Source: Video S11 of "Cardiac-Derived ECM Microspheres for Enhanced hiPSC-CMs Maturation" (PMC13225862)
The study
The authors make porous microspheres from decellularized pig heart extracellular matrix (dcECM), by electrospraying with alginate, crosslinking with glutaraldehyde and then removing the alginate. They grow heart muscle cells derived from human induced pluripotent stem cells (hiPSC-CMs) on them and follow the cells over short and long culture.

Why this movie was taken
It is the last of a series of brightfield videos (Videos S4 to S11) of hiPSC-CMs on dcECM microspheres, taken from day 30 to day 240 of culture; this one is day 240. It is a single panel with no stain; the cells carry the calcium sensor GCaMP, but it is not imaged here. No electrical or mechanical stimulation is described. The microspheres averaged about 210-233 µm across when made. The methods give recording at 100 frames per second on a temperature-controlled stage; no clock or scale bar is visible in the frames, and the playback speed of this file is not stated. The paper does not name the curved bands in view.

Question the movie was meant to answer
Is there any contractile movement at this culture age, and if so, how often, how regular and how uniform across the field is it?

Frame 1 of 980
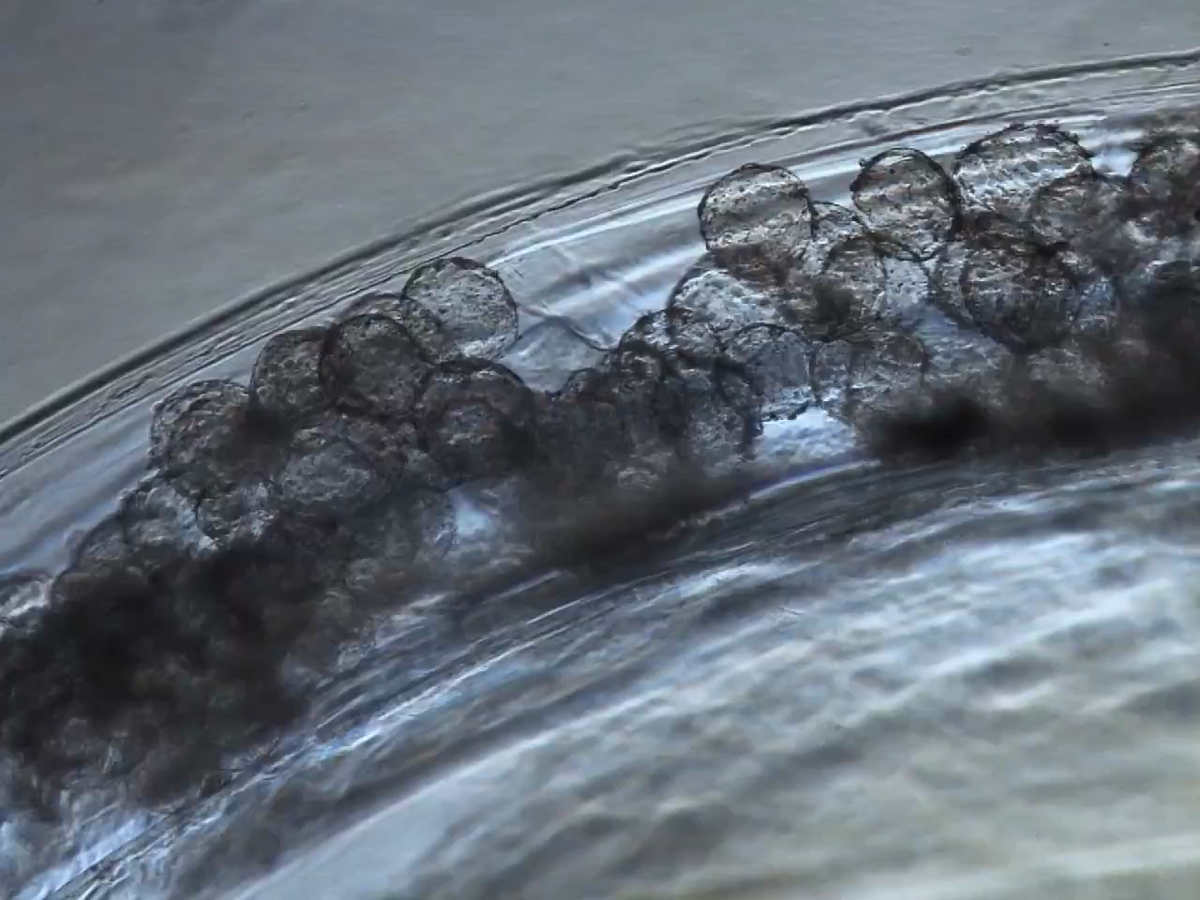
The system is a piece of engineered heart tissue: hiPSC-derived cardiomyocytes living on porous beads of decellularized pig heart matrix, now 240 days into culture. Cardiomyocytes of this kind usually pace themselves: spontaneous depolarization opens calcium channels, the sarcoplasmic reticulum releases more calcium, and sarcomeres shorten, then relax as calcium is pumped back. Gap junctions can pass the impulse between cells, so cells bridging neighbouring beads could make a whole cluster contract as one. The matrix gives them adhesion sites and a load to pull against. With no stimulation described, any rhythm here should come from the cells themselves, and the movie asks whether it persists, how regular it is, and whether the beads share it.

The beads have kept their rounded outlines and are packed several deep into a continuous aggregate, so the scaffold has not collapsed. Rough, dark material coats many beads and fills the gaps between them, probably cells with the matrix they have deposited; the densest masses may simply be thicker tissue, though dead cells or debris would also block light. Individual cells and sarcomeres are not resolved. The curved bands flanking the aggregate are probably the vessel wall, not tissue. One still frame cannot show viability or contraction, so the beating state remains open.

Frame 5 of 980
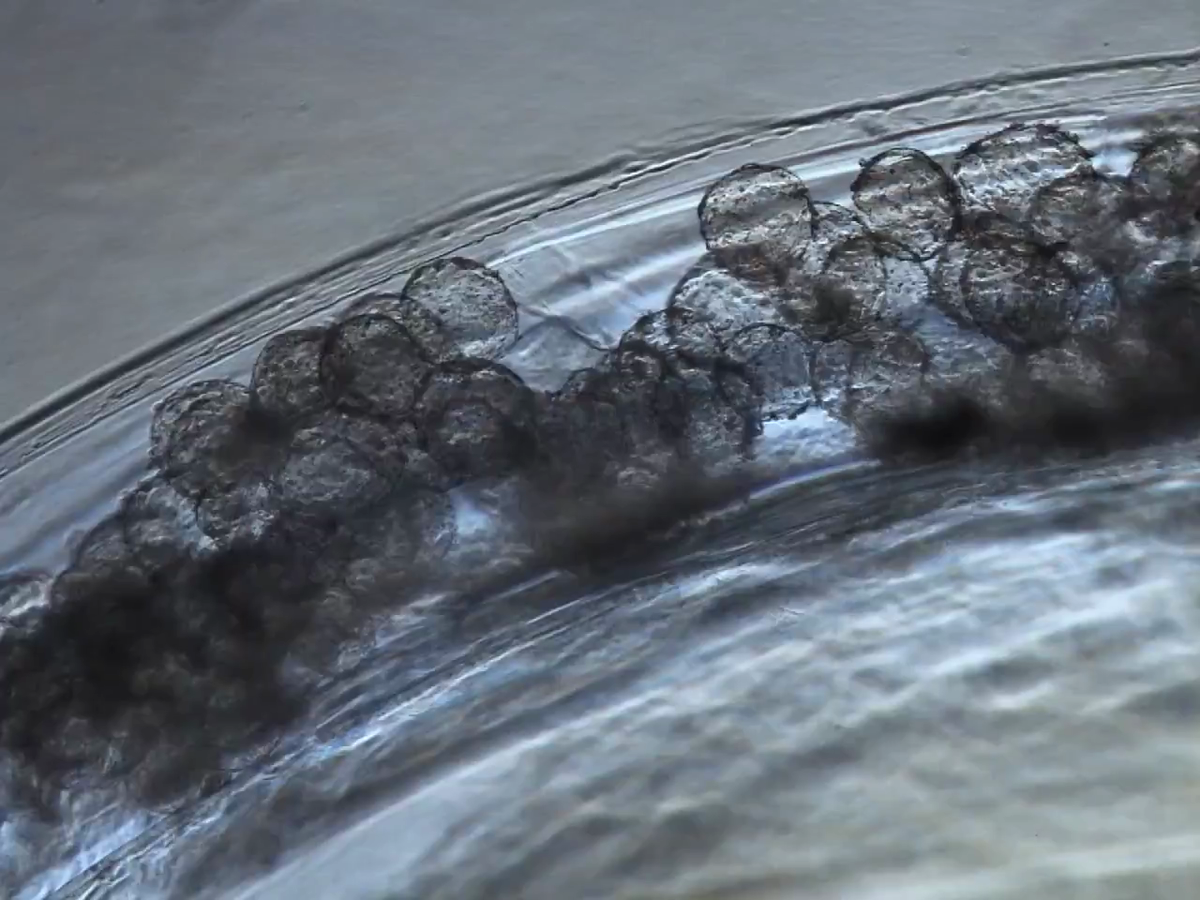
The tissue does not visibly contract over these few frames: the beads hold their outlines and spacing, and the dense tissue along the inner side of the aggregate stays in place, with no pull between neighbours. That says little about whether the cardiomyocytes are alive or paced. If each frame is one recorded frame at 100 per second, only about 40 milliseconds have passed, whereas hiPSC-cardiomyocytes in other cultures typically take a few hundred milliseconds to shorten and relax, and often rest a second or more between beats.

The simplest reading is that the window falls in a pause between beats, with cytosolic calcium low and sarcomeres relaxed, but silent cells, or shortening too weak to move the stiff crosslinked beads, would look the same. The unmoving beads do give a resting reference against which any later twitch can be judged.

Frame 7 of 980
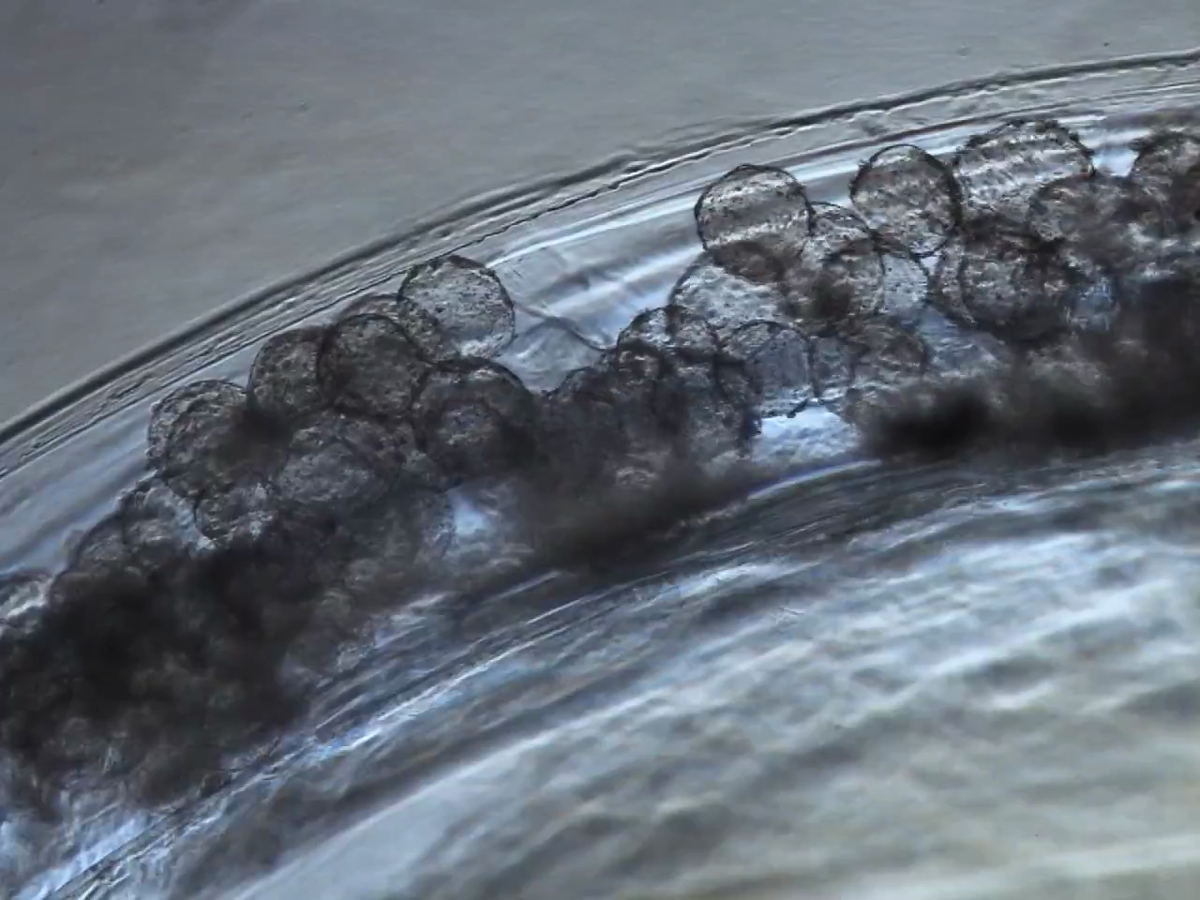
The cardiomyocytes appear to start a beat here: after the quiet frames, beads on both sides of the aggregate shift abruptly by a few percent of their diameter. The left-hand cluster moves mostly sideways along the curve and slightly outward, and the nearest outer bead of the right-hand cluster goes the same way, while the beads beneath it move mainly outward, by about 4%, so the displacement is not uniform. The flanking bands stay in place and the darkest tissue shifts by only about 1%, which rules out a moving stage or camera.

The beads remain round, so they are being carried rather than squeezed. Cells on and between them are probably shortening after a calcium rise and tugging the stiff matrix around better-anchored tissue. Separate clusters moving within two frames fits electrical coupling, though mechanical drag through the aggregate could also spread the motion.

This favours the earlier reading of a pause between beats over silent or too-weak cells. Fluid drift is less likely given the sudden onset, but a return to rest and a repeat are needed to establish a rhythm.

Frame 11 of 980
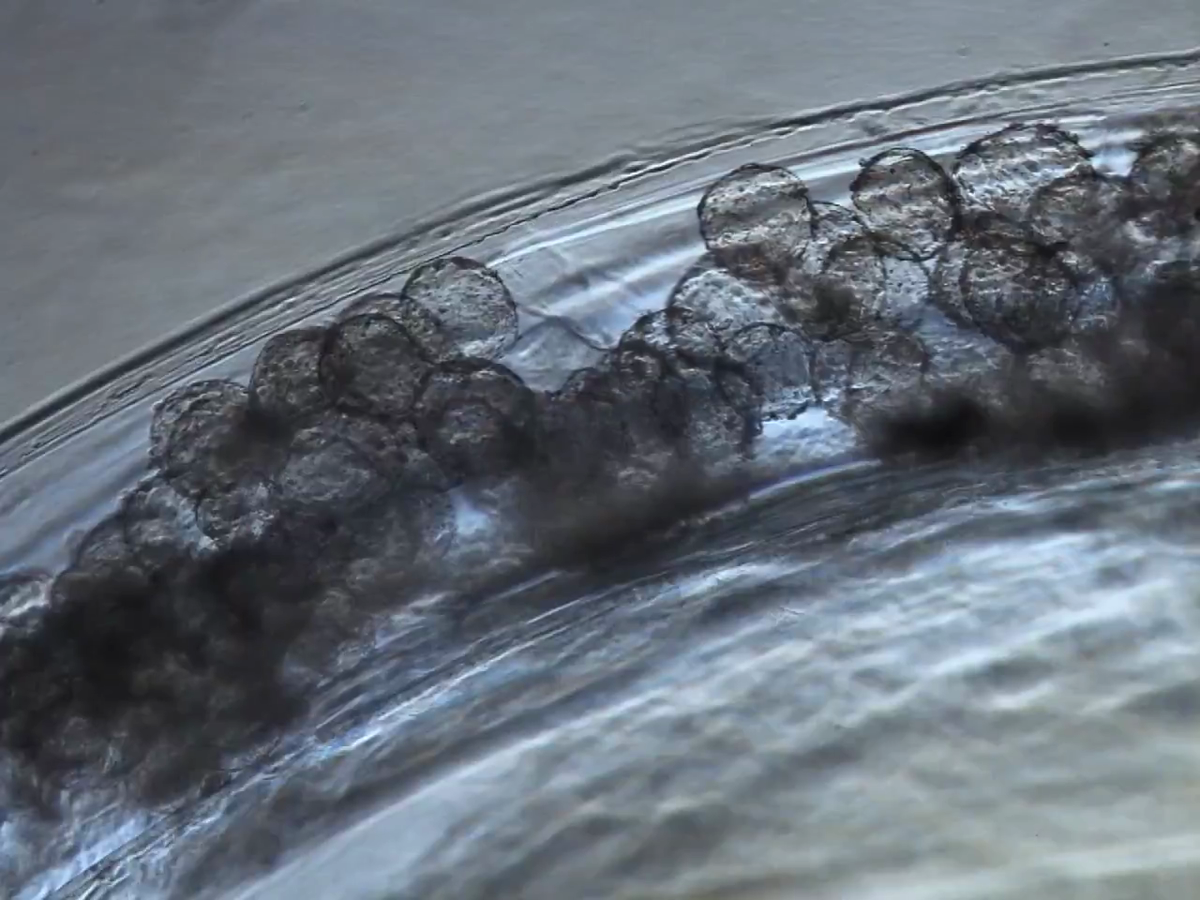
The tissue finishes its pull and relaxes. The deeper beads on the right go on moving outward for about two more frames, to roughly 6% of their diameter, while most of the left-hand cluster is already sliding back along the curve; by the end of the interval all of them are within about 1% of their resting places. Cardiomyocytes on and between the beads are probably pumping calcium back into the sarcoplasmic reticulum, letting sarcomeres lengthen while the stretched matrix and bead contacts recoil. The offset between the two movements could reflect the order in which cells shorten, or simply load passing through the packed beads.

The reversal supports a twitch over one-way fluid drift. The darkest inner tissue moves by no more than about 2% and could be anchoring the aggregate. The outermost right-hand beads also move by only about 2%, so the strongest displacement lies in the layer beneath them.

Out and back within about six frames would be only some 60 milliseconds at 100 per second. Other hiPSC-cardiomyocyte clusters take roughly 230-400 milliseconds to contract and relax (PMC10643565), so the file may be resampled. A second beat is still needed to show rhythm.

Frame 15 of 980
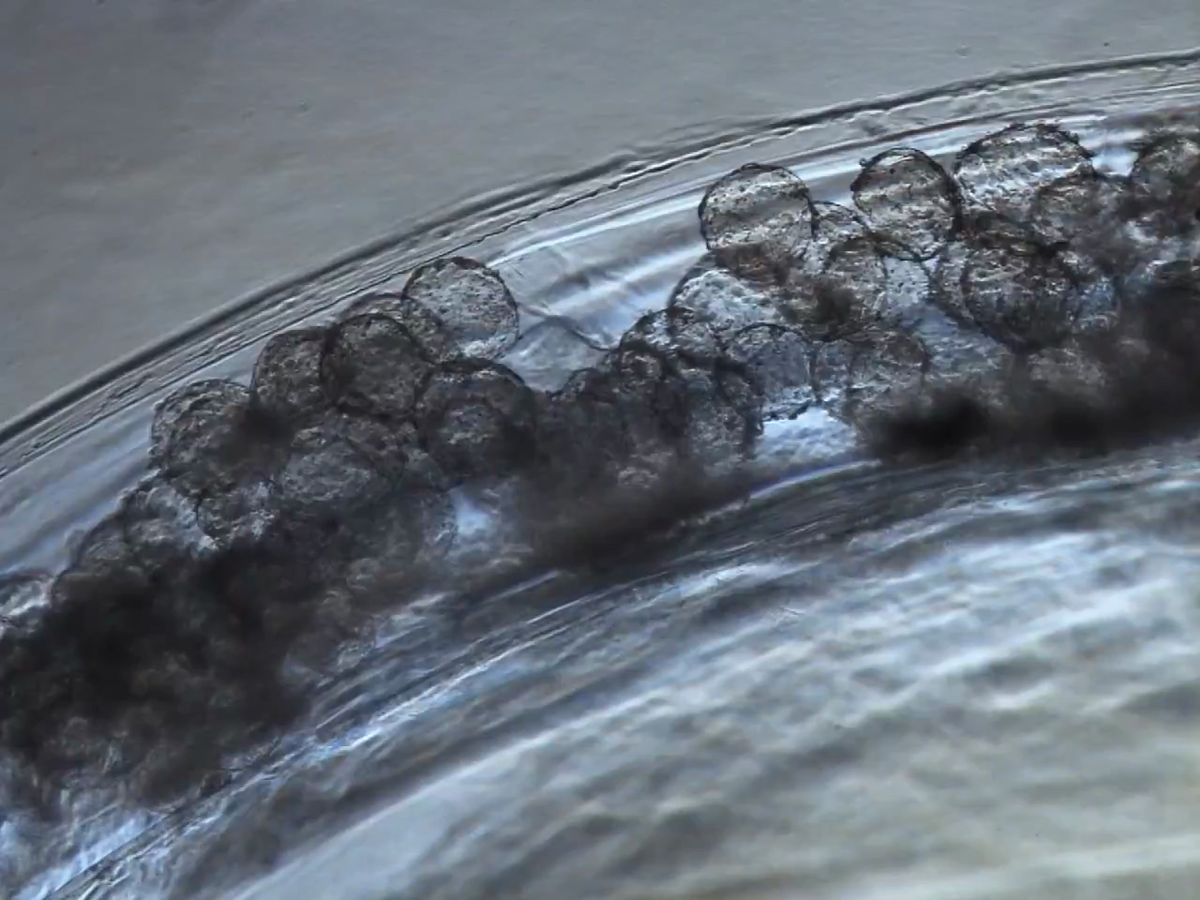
The tissue is close to rest after the twitch. Beads on the outer side of the aggregate keep their outlines, contacts and focus, and any remaining shift along the curve is about one percent of a bead diameter, near the limit of what can be trusted here. The dense inner tissue stays still.

Most of the return was therefore over by the previous note, and what remains is at most a slow tail. Such a tail would fit cardiomyocytes clearing the last of their cytosolic calcium while crossbridges detach, with the matrix and bead contacts creeping back viscoelastically. The movie shows neither calcium nor force, so this is a guess.

Beads settling rather than drifting onward again favours a twitch over fluid flow. No second contraction has begun, so the pacing interval is still unknown, and one beat cannot show rhythm or how well the clusters are coupled.

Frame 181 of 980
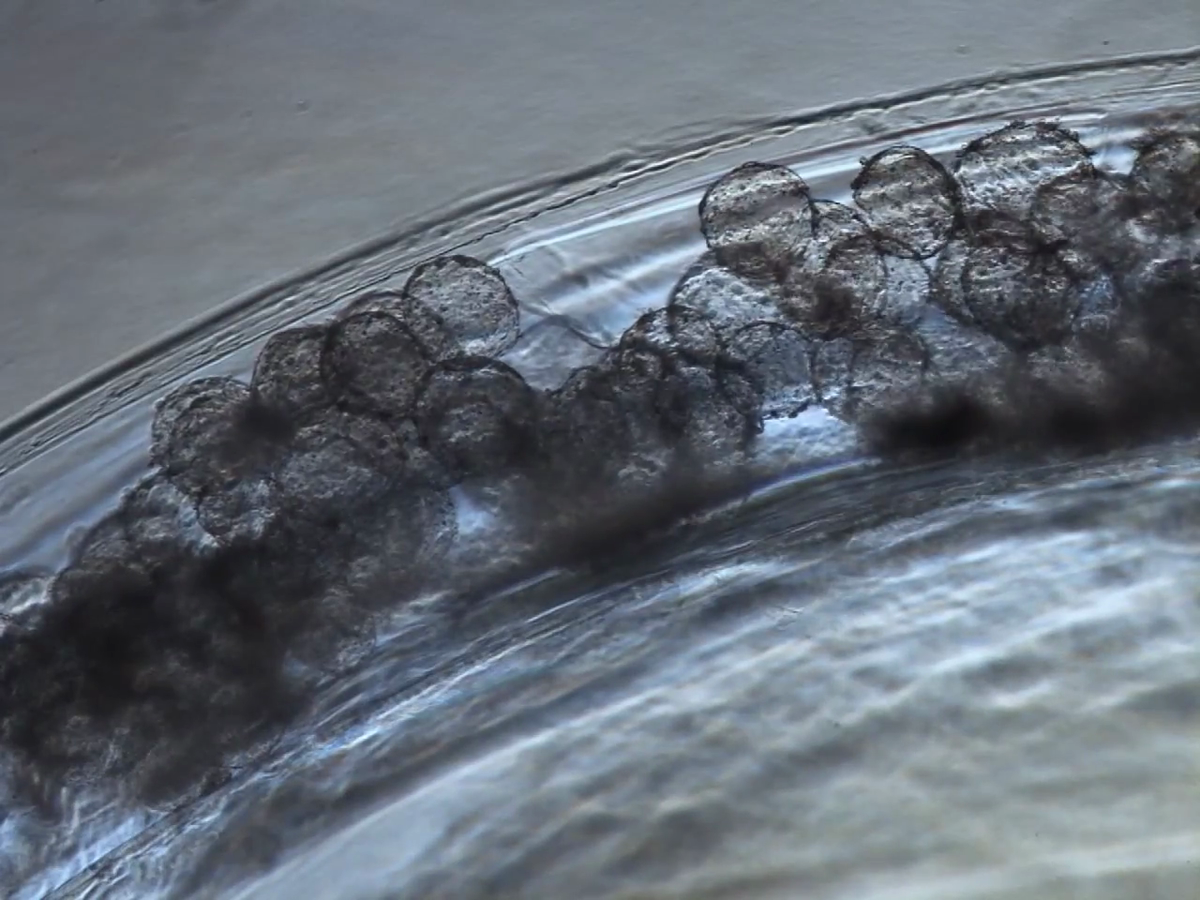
The cardiomyocytes are still beating: a dozen more contractions follow in this interval, so the single twitch seen earlier has become a rhythm. Nothing described here stimulates the tissue, so it is most likely pacing itself. In the latest beat the beads beside the gap between the clusters shift sideways along the curve by about 3% of their diameter and the deeper right-hand beads move outward by about 6%, then return over a few frames. Over the run of beats the rise takes only a frame or two and the return about four, which fits a fast calcium-triggered pull and slower relaxation as calcium is cleared and the matrix recoils, though calcium is not imaged.

The beats come about every 14 frames, with little variation. At 100 frames per second that would be about seven per second. Spontaneous hiPSC-cardiomyocyte spheroids elsewhere beat at 0.3-1.3 per second (PMC12900431), and tissue rings driven by circulating waves at about 2-4 in static culture (PMC7070090), so the earlier suspicion that the file is resampled is strengthened.

Between beats the beads regain nearly the same positions and contacts, so these contractions have neither loosened nor visibly compacted the aggregate. The densest inner tissue moves little, by about 1% on the left and up to 3-4% on the right, whether anchored or contracting less.

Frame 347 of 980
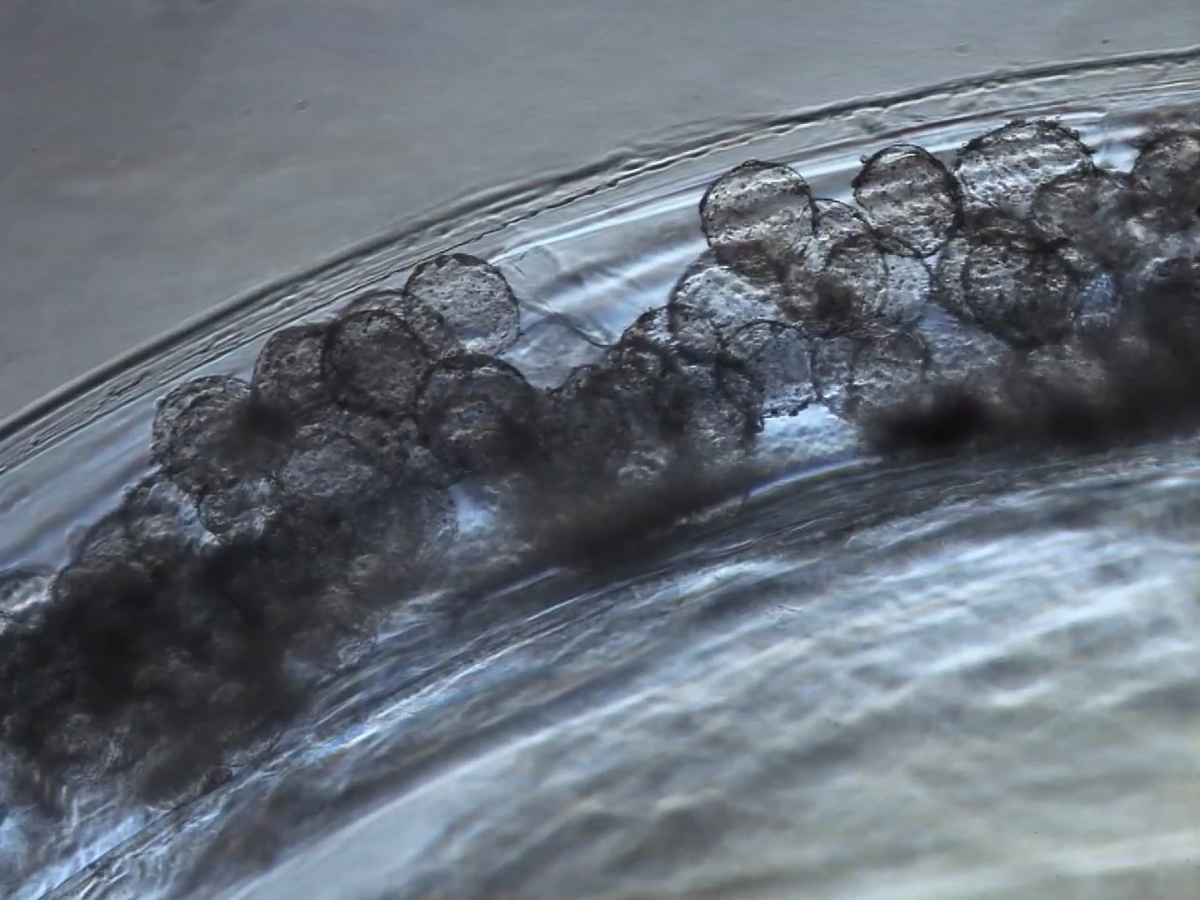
The cardiomyocytes keep beating, with another dozen contractions about 14 frames apart and no visible change in the tissue at rest. The pace has therefore held to within a few percent, as expected if the cells pace themselves.

In the latest beat the left-hand cluster and the nearest right-hand outer bead slide the same way along the curve, those closest to the gap by about 4% of their diameter. The deeper right-hand beads move outward by about twice as much. As they fall back, nearly every bead on both sides is left displaced along the curve by the same 2% or so, as if the aggregate recoils as one body, and the next frames bring it to rest. Pull and return each fit within about four frames here, and bead position combines sarcomere shortening, matrix recoil and resistance from neighbours, so it need not follow calcium directly.

The contraction is uneven, but the contrast lies mainly between the deeper right-hand beads and the rest rather than between the two clusters. Within the left-hand cluster the motion fades away from the gap. Weaker local force, firmer anchorage or motion in depth could each explain that, and both clusters move in every beat, which fits coupling of some kind, electrical or mechanical.

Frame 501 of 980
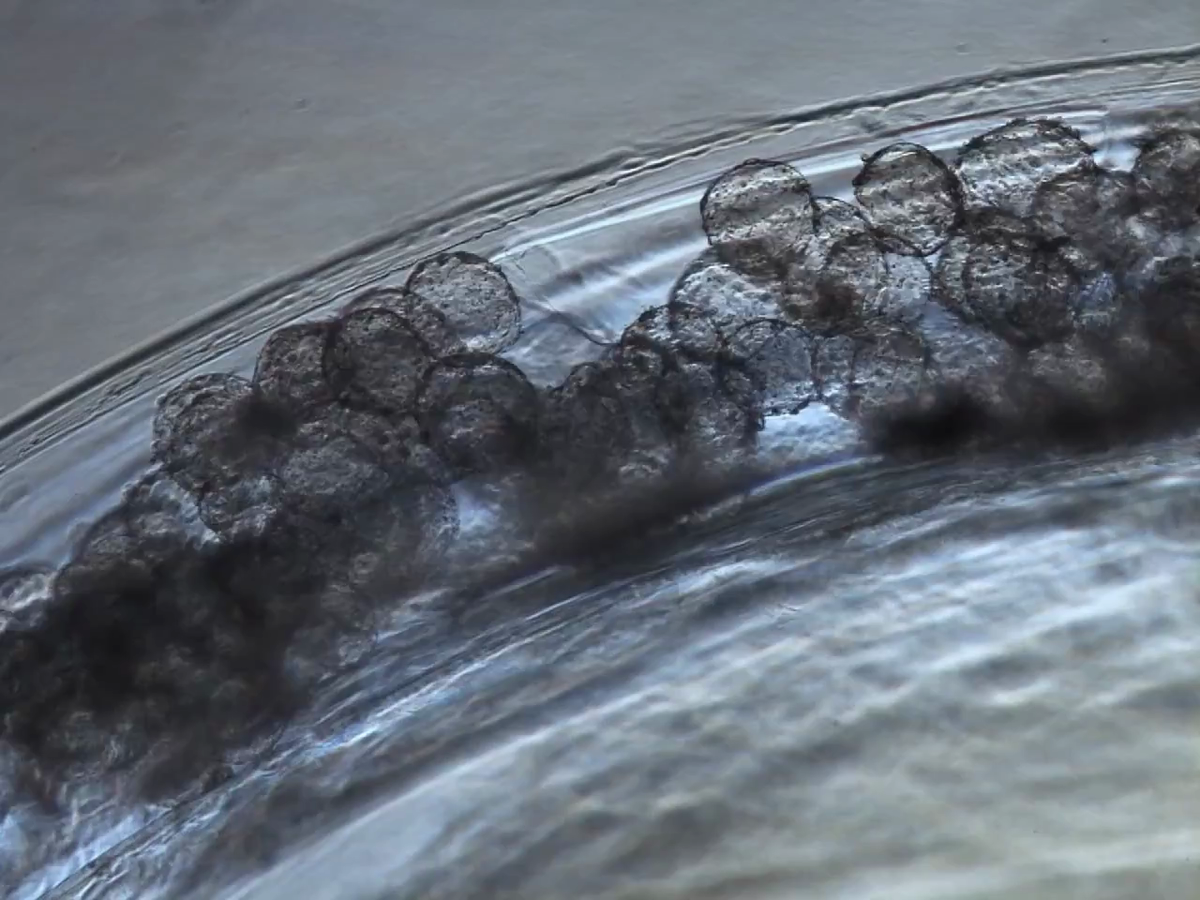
The cardiomyocytes are still driving a repeating beat, and the tissue has not visibly changed its resting state. Ten more contractions arrive, mostly 14 to 16 frames apart, and the beads regain nearly the same places and contacts after each, with no slippage or compaction. Pacing remains probably intrinsic, from coupled cells or a dominant cluster, and has slowed only slightly if at all.

Each beat is brief: the beads leave rest, reach their peak within a few frames and are back two to four frames later. In the latest complete beat the deeper right-hand beads move outward by about 6% of their diameter. The left-hand beads near the gap slide along the curve by about 4%, as far as the nearest right-hand outer bead, so the left-hand cluster is not weaker there; the other outer right-hand beads barely move. Calling the inner tissue nearly still was too firm, because the dense mass on the right shifts along the curve and outward by up to 3% in time with the beat, while that on the left moves by about 1%. Contracting cells in or beside the right-hand mass may be pulling on the beads above them, or be dragged by them. Motion is uneven, without showing whether the clusters are electrically uncoupled.

